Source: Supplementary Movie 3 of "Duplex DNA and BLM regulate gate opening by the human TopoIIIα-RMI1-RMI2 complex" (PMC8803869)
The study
The authors hold one DNA molecule between two optically trapped beads, move it between buffer channels, and use force measurements and fluorescence to study how TRR acts on single-stranded DNA (ssDNA) and how a second DNA molecule interacts with it.

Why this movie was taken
It is a purified in vitro assay, with no cells. Lambda-phage ssDNA is tethered between two streptavidin-coated beads (4.6 µm; the two round objects at left and right), bound by TRR at a lower coating than in a companion high-salt movie, and incubated with circular double-stranded plasmid DNA (pBR322, 4,361 bp). It is filmed in standard buffer (100 mM NaCl, 2 mM MgCl2). The single greyscale channel is wide-field fluorescence of the intercalating dye SYBR Gold, which reports the plasmid DNA; TRR is not shown. Pixel size is 135 nm (field about 43 by 7 µm). Playback is 4-fold sped up; the frame interval is not stated and no clock is printed.

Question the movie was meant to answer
In standard buffer, where does the plasmid DNA signal appear along the tether, and how does it behave over time?

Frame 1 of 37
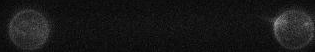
The system is one lambda ssDNA molecule, coated with TRR and held at both ends by trapped beads. TopoIIIα is a type IA topoisomerase: it cuts one strand of ssDNA, holds the ends through a transient covalent bond, and lets another DNA pass through the opening before resealing it. In other work, RMI1 and RMI2 tune that gate, and with BLM helicase the complex separates linked DNA molecules after recombination. The experiment asks whether TRR on the tether can engage a second, double-stranded DNA. A circular plasmid is useful here because it could be held by protein contacts or, if passed through the ssDNA gate, become linked to the strand. A protein bridge should hold a plasmid in one place, whereas a linked ring could move along the strand without leaving it, although motion alone would not prove linkage.

At the start, no distinct plasmid is resolved along the tether. The roughly 30 µm gap between the beads is at background, a span that fits well-extended lambda ssDNA and exceeds the duplex contour length of about 16 µm. The strand and its TRR are therefore inferred. The darkness does not show that plasmid is absent: it could already be bound from the incubation but not yet stained, since both beads are dim too. SYBR Gold signal is strongest on the inner edge of the right bead, with a faint wisp beside it, possibly DNA stuck there or bead glow.

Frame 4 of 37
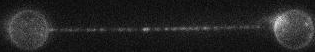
The tether now lights up along nearly its whole length, most simply because SYBR Gold is reaching plasmid that the TRR-coated ssDNA picked up during incubation. Faint separate patches appear first, then a weak line with a bright pair right of centre, then an almost continuous, beaded line that fades just short of the right bead. That spread points to many binding sites along the strand rather than one anchor.

Both beads brighten over the same frames, and little glow from free stained DNA develops in the surrounding solution, so arriving dye explains the gain better than fresh capture. Capture of a few more plasmids cannot be excluded, and SYBR Gold also stains ssDNA in other work (PMC7053750), so the weak continuous line may be the strand itself. The brighter spots are the better candidates for plasmid.

The pattern also reshuffles: the bright pair dims relative to the rest, and a new brightest spot appears left of the middle. Plasmids could be moving along the strand, or dye could be reaching them at different times; these few frames cannot separate the two, and neither shows linkage.

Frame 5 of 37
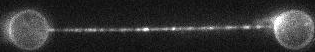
The DNA on the TRR-coated strand keeps taking up SYBR Gold, and the strand now shines along its full length; the stretch beside the right bead, nearly dark a frame ago, has filled in. That end therefore carries DNA too, and its earlier gap was probably incomplete staining rather than bare or missing strand.

The brightest spot, left of the middle, stays in place and gains signal, as expected if one or more plasmids are held there, at least over this interval. Several weaker spots in the right half, including three toward the right bead, also reappear within about 0.2 µm of their former places. So most of the change is the same pattern becoming brighter, although some spots between them differ, and short slides remain possible there.

Both beads brighten as well, most strongly on the right bead's inner face. A rise shared by tether and beads fits dye still arriving in the channel, so the gain cannot be read as new capture by TRR. Nothing here tests whether any plasmid is linked to the strand.

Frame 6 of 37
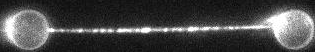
The DNA on the TRR-coated strand keeps taking up SYBR Gold, and fast: the whole tether roughly doubles in brightness within one frame. The brightest spot, left of the middle, keeps its place and broadens, which fits plasmid held there, although signal nearing saturation would widen any bright spot. New bright patches appear just to its left and right of centre, while the spots near the right bead no longer stand out from a smooth bright line. Sliding could produce these changes, and so could dye filling in dimmer plasmids or the ssDNA between them.

The beads show that staining is not confined to the tether. A broad bright cap now covers the left bead's outer face, away from the strand, and the right bead's inner face brightens strongly too. Both caps lie on the same side of their beads, so flow has probably swept bead-attached DNA that way, where it takes up dye. Loading of dye is therefore still under way throughout the channel, and linkage remains untested.

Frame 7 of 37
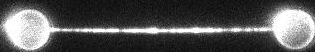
The DNA on the TRR-coated strand goes on taking up SYBR Gold, and many of its separate bright patches now merge into longer runs with only a few dim breaks. More dye on DNA already there is the simplest cause, because the beads brighten even more conspicuously, over their whole surfaces as well as their caps. Further plasmid captured between occupied sites could contribute, but about half the line is now saturated and local differences are hidden.

The two strongest spots, left and right of the middle, both lie slightly under 1 µm closer to the right bead, and the dim breaks beside them shift similarly. Neighbours moving together suggest that the strand itself was repositioned, rather than plasmids sliding independently. The tether's right end also now meets its bead lower, nearer the bead's midline, so that bead probably rotated or its attachment shifted. The plasmids therefore probably stayed bound to their local sites; linkage remains untested.

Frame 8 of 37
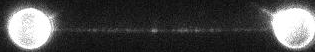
Most of the SYBR Gold signal vanishes from the TRR-coated strand within one frame, but the DNA pattern survives. A faint row of spots remains along a still-straight line between similarly spaced beads, so the tether is intact. The beads brighten to near saturation, which argues against a uniform cut in exposure or bleaching.

The brightest spot, left of the middle, stays where it was, and a group of weaker ones persists right of centre. Allowing for the strand's earlier shift of about 1 µm, this row resembles the one already visible at frame 4. Those spots were therefore probably plasmid-rich sites from early in staining, and the brighter continuous line was dye filling in on top of them.

Dye may have washed off the strand, perhaps during a channel or flow change. The strand may instead have left the focus or the field for part of the exposure, which would dim every site together. The outer cap on the left bead has gone, and wisps now project from both beads' inner, upper sides, so flow has changed. Plasmid release could contribute, but would not be expected to spare the pattern so evenly. Linkage remains untested.

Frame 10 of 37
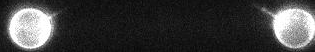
The tether disappears from view: the last detectable SYBR Gold signal between the beads goes within one frame and none returns in the next. This alone does not show that plasmid left TRR, because the strand itself can no longer be seen.

Both beads also dim gradually, and their interiors are no longer fully saturated. Dye washout or bleaching may contribute, although the tether's faster loss could simply reflect how faint it already was. Plasmid release and strand rupture would also leave the gap dark; in the authors' companion high-salt movie, stained beads likewise stay bright after the signal between them vanishes. Nearly unchanged bead spacing cannot exclude rupture, because the traps hold the beads anyway.

A sideways displacement is another possibility. The wisps slant inward from the two beads at about 30° toward the same side. A single flow would not comb loose bead-attached DNA in two such different directions, whereas the ends of one strand bowed sideways would converge like this. A bow that steep would carry the middle of a 30 µm tether about 4 µm aside, to the edge of this narrow field or beyond. Bead-attached DNA remains an alternative, and linkage remains untested.

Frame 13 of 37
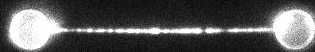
The TRR-coated strand and much of its DNA cargo were still there: the SYBR Gold signal returns as a straight, beaded line from bead to bead, which rules out the strand rupture left open at frame 10. It first reappears as a faint band, about 2 µm wide across the tether and offset toward the side where the wisps pointed, then sharpens within one frame. The strongest patches and the dim breaks right of centre are already in matching places, and the band repeats the row of spots last seen at frame 8. The strand was probably moving sideways or out of focus while the beads stayed sharp, although dye rebinding to retained DNA could add brightness. The dimming of frames 8–10 was therefore mainly loss from view.

Fresh random capture would be unlikely to restore the same pattern, so DNA probably stayed at its sites through the interval, though dye on ssDNA still contributes. The wisps vanish and a bright cone forms on the left bead's inner face, suggesting that flow changed and swept bead-attached DNA along the tether. Linkage remains untested.

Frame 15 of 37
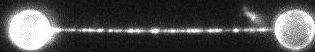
The TRR-coated strand loses part of its SYBR Gold signal, mostly from the continuous stretches, leaving a clearer row of separate DNA spots. The strongest spot, just left of the middle, holds its position through the interval, as do an isolated spot toward the right bead and some of those toward the left bead. This supports frame 13's case for fixed sites, where TRR probably holds plasmid. Weaker patches between them split and shift slightly, so short slides or exchange remain possible there.

The right bead's inner cap fades too, so some of the thinning is probably dye leaving or bleaching; the saturated left bead cannot show a comparable loss. Plasmid release could contribute.

A blurred streak of stained DNA, roughly 3 µm long, appears off the tether near the right bead. A single pBR322 circle could stretch only to about 0.7 µm, so this is more likely bead-attached DNA, a drifting clump, or a plasmid blurred by motion than one plasmid at rest. Nothing shows it leaving the strand, and linkage remains untested.

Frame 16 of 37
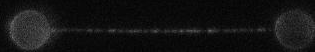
The DNA-carrying tether stays intact, and its SYBR Gold-stained DNA keeps most of its places along the strand. Tether, beads and background all dim about fivefold or more in one frame, including the left bead that was saturated. A drop shared this widely points mainly to lower illumination, exposure or display gain, so it should not be read as mass release of plasmid from TRR, although some dye loss or bleaching could be hidden within it.

With less saturation, the relative pattern is more informative. The spot just left of the middle keeps both its place and its brightness relative to the rest of the strand. Patches right of centre, and one toward the left bead, now match or exceed it, but saturation had probably clipped them before. The isolated spot near the right bead is weaker yet still in place, between dim breaks. Most spots lie within about half a micrometre of where they were, so short shifts are possible, but nothing here requires plasmid to have moved to new sites or left.

The stained streak off the tether is gone or too dim to see, and nothing shows it joining the strand. Linkage remains untested.

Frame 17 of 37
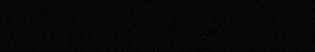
The TRR-coated strand and its DNA cannot be followed in this interval, because the tether, both beads and the background glow all go dark together, and brightening the frame recovers only noise. Plasmid release from TRR or a broken ssDNA would empty the gap but leave the stained beads glowing, so excitation or the camera was most likely switched off, perhaps to limit bleaching or during a channel move. The authors' companion movies contain similar blackouts from which the beads and tether return. Loss of both beads from the traps is possible but less likely, since the background falls too.

Frame 16's shared dimming was therefore probably the start of this blackout.

Plasmid could stay bound, slide or exchange unseen in the dark. If signal returns, spots in the same places would favour stable holding by TRR, whereas a changed pattern on an intact strand would favour movement or exchange.

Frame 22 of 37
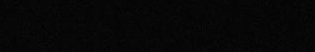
The TRR-coated strand and any plasmid on it remain unobservable: tether, beads and background stay dark throughout, and brightening reveals only noise. This says nothing about whether DNA was released or the strand broke. A blackout lasting several frames fits excitation or recording being switched off better than a brief flicker. A channel move alone would not explain it, because trapped beads normally stay in view while the flow cell moves around them.

The molecules need not be idle. In other work, type IA topoisomerases such as TopoIIIα cut and reseal ssDNA with Mg2+ but without ATP, so TRR could still open its gate here, and plasmid could slide, exchange or stay held. With the light off, bleaching and light-induced DNA damage would pause, while dye could re-equilibrate. If signal returns, matching spot positions would therefore support stable holding more strongly than brightness would, though still not linkage.

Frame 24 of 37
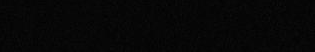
The TRR-coated strand and any plasmid it holds still cannot be observed: tether and beads remain dark, and brightening brings out only noise with no line, spot or bead outline. Stained bead-attached DNA should be the easiest thing to see here, so its continued absence again fits excitation or recording being off, and it gives no evidence for or against plasmid release or strand rupture.

A longer dark gap does make any later comparison more demanding. Plasmid held only by reversible TRR contacts has more time to slide, exchange or leave, although without a clock that time is unknown. If the tether reappears, spots should be compared by their fractional distance between the beads, since the traps could be moved in the meantime and stretch or relax the ssDNA. Even a matching pattern could include new plasmid captured at the same TRR-rich sites, a possibility frame 22's note did not allow for.

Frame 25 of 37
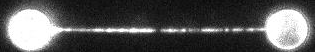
The ssDNA tether survived the dark gap with DNA still on it, but the DNA is arranged differently. A straight, beaded SYBR Gold line again joins both beads, now across a gap about 3–4% shorter. Tether, beads and background return together, so the blackout was an interruption of illumination or recording, not strand rupture or lasting loss of the beads.

Compared by fractional distance between the beads, the new pattern only weakly resembles the one before the gap. The half of the strand toward the left bead now holds about 57% of the signal instead of just under half. A sharp dark break lies at mid-tether, where there was only a shallow dip beside the brightest spot. DNA has therefore probably moved along the strand or exchanged in the dark, so firm holding of every plasmid at one TRR site is unlikely. A few breaks toward the right bead still roughly match, so some positions may be fixed.

The bright region left of the middle is nearly continuous for about 8 µm. A pBR322 circle spans at most 0.7 µm, so that region needs many plasmids, dye on the ssDNA, or both. The left bead's cone persists, probably bead-attached DNA. Linkage remains untested.

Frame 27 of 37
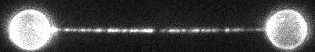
The DNA on the TRR-coated strand shifts within bounds while SYBR Gold signal declines, most likely because the dye bleaches now that illumination is back. Both saturated beads grow steadily dimmer inside as the tether fades, so the loss is not specific to TRR-bound plasmid, although some release could be hidden within it.

As the glare falls, the long bright region left of the middle resolves into separate patches, and its brightest point moves over 2 µm to its right end, although saturation makes that ranking approximate. The roughly 1 µm dark break beside that end keeps its position, so DNA does not spread freely across the boundary. Plasmid may therefore be able to move inside a stretch but be stopped at its edge, perhaps by bound TRR. The break also suggests that dye on bare ssDNA adds little signal there, unless TRR or local strand structure limits staining.

Weaker spots in the right half change from frame to frame; one near the right bead blurs and then reappears at nearly the same place, so a spot's absence in a single frame is poor evidence for plasmid loss. Linkage remains untested.

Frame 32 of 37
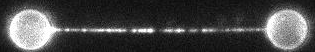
The DNA on the TRR-coated strand keeps moving within bounded stretches without leaving it. The dark break near mid-tether stays in all these frames, and a second break opens about 4 µm to its left, splitting the long bright region in two. Between these breaks the brightest point switches repeatedly between two places about 2 µm apart. On the right, the brightest point also wanders by about 1 µm between the mid-tether break and the next.

These shifts are far larger than camera noise and keep almost no memory from one frame to the next, while the tether's total signal stays steady to within a few percent. Little free stained DNA glows in the solution to replace any that leaves. Plasmid diffusing along the strand between obstacles, perhaps TRR complexes, would look like this. Such movement without loss is what a linked ring would show, although hopping between TRR contacts, flexing about an anchor or dye exchange could contribute, so linkage is favoured but not proved.

The left bead brightens briefly before dimming, so the steady decline up to frame 27 is not simple bleaching; illumination or dye supply probably varies too. A faint haze off the tether near the right bead may be drifting stained DNA, but nothing shows it leaving the strand.

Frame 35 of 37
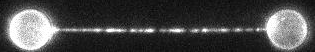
The DNA on the TRR-coated strand stays in the same few segments, while it moves about inside them. Three dark breaks, at mid-tether and about 4 µm to either side, hold their positions in every frame, and the patches just left of the mid-tether break and beyond the left one recur at nearly the same sites. The breaks therefore act as several fixed boundaries rather than one.

Between the middle and right breaks, the brightest point moves back and forth over about 1.5 µm without crossing either break. The wandering seen up to frame 32 on the right therefore looks like reversible, confined diffusion rather than directed travel. Plasmid rings linked to the strand and stopped by bound TRR would behave this way; so could plasmid hopping between nearby TRR contacts. Dye exchange may contribute, and because one pBR322 circle spans at most 0.7 µm, a patch that broad probably holds several.

Nearer the right bead, spots come and go more freely, so DNA may be less hindered there. The haze, still faintly visible off the tether in the first of these frames, has gone by the last with no visible capture. The pattern is consistent with linkage but does not prove it.

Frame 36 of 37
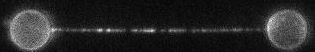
The DNA on the TRR-coated strand keeps to the same segments while SYBR Gold signal falls everywhere at once. Tether, both beads and background all drop to a little under half within one frame, as at frame 16, so reduced illumination, exposure or display gain explains the drop better than plasmid release or bleaching.

The three dark breaks stay close to their earlier places, and the patch just left of the mid-tether break still ends at the same boundary, so fixed boundaries remain the best reading. Beyond the left break, the brightest signal now sits as two spots at the end of that segment nearer the left bead, a shift of roughly 1 µm that fits plasmid diffusing within its segment. Spots nearer the right bead fade into a weak line, but that part of the strand keeps about its former share of the signal, so there is no clear sign of release.

With the glare gone, the left bead's cone shrinks to a short stub at the tether's attachment, so earlier notes probably overstated how much bead-attached DNA it contained. Linkage remains the favoured explanation for DNA that moves but stays on, without being proved.

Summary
TRR binds ssDNA, and its TopoIIIα subunit can open one strand and reseal it. Here TRR on a stretched lambda strand could hold plasmid through protein contacts or, by opening its gate, link it to the strand. No clock is shown, so times are frame numbers.

The strand was dark at frame 1. By frame 4, SYBR Gold signal lay along most of it, and by frame 7 the patches had nearly merged as the beads brightened too. This was most simply dye staining plasmid already bound. Signal faded over frames 8–10, but the same pattern returned by frames 12–13, so the strand had survived and had probably moved sideways or out of focus. By frames 15–16 the continuous line had thinned into separate patches.

Everything was dark in frames 17–24, most likely without excitation or recording. The tether returned at frame 25 with its DNA rearranged. Through frame 36, DNA moved within a few segments without leaving the strand. The shared dimming at frame 36 was probably optical, and frame 37 is dark.

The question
Stained DNA appears at many places along nearly the whole tether (frames 4–7, 25), with no single anchor. It is mobile but confined. A dark break persists at mid-tether through frames 25–36, and two more, about 4 µm to either side, become clear by about frames 29–31. Between them the brightest points move by 1–2 µm from frame to frame, far beyond camera noise, while the total signal stays steady (frames 27–35). I saw no patch cross these breaks, although movement could be missed between frames.

Plasmid that moves yet stays on is what rings linked to the strand would show, with bound TRR perhaps acting as obstacles. The authors' caption likewise describes most plasmids as diffusing, consistent with catenation. In their high-salt companion movie, the DNA spreads and drifts much more freely along the strand, as expected once most TRR has left. Linkage is not proved here: SYBR Gold also stains ssDNA, neither TRR nor a plasmid-free control is shown, and hopping between TRR contacts could look similar.

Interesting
1. Dark breaks persist, especially at mid-tether (frames 25–36), where only a shallow dip was seen before the dark period. They could be TRR complexes that block plasmid, TRR-poor segments or sequences that hold DNA weakly. Persistence is fairly certain; the cause is not. Fluorescent TRR imaged with plasmid on many tethers would show whether breaks coincide with protein.

2. Brightness moves back and forth inside a segment without crossing its breaks (frames 28–35). Confined diffusion of linked plasmid is the favoured reading; hopping or dye exchange could mimic part of it. Sparse, covalently labelled plasmids, circular or linear, with wild-type and catalytically dead TopoIIIα, would test whether linkage and the gate are needed.

3. The DNA pattern changes across the dark period, with more signal in the half toward the left bead, and the bead gap is about 4% shorter (frame 16 versus 25). Both shifts are clear. An operator probably moved a trap; compaction by TRR or plasmid bridging is less likely. Simultaneous force and trap-position records would decide, since compaction at fixed traps should raise tension.

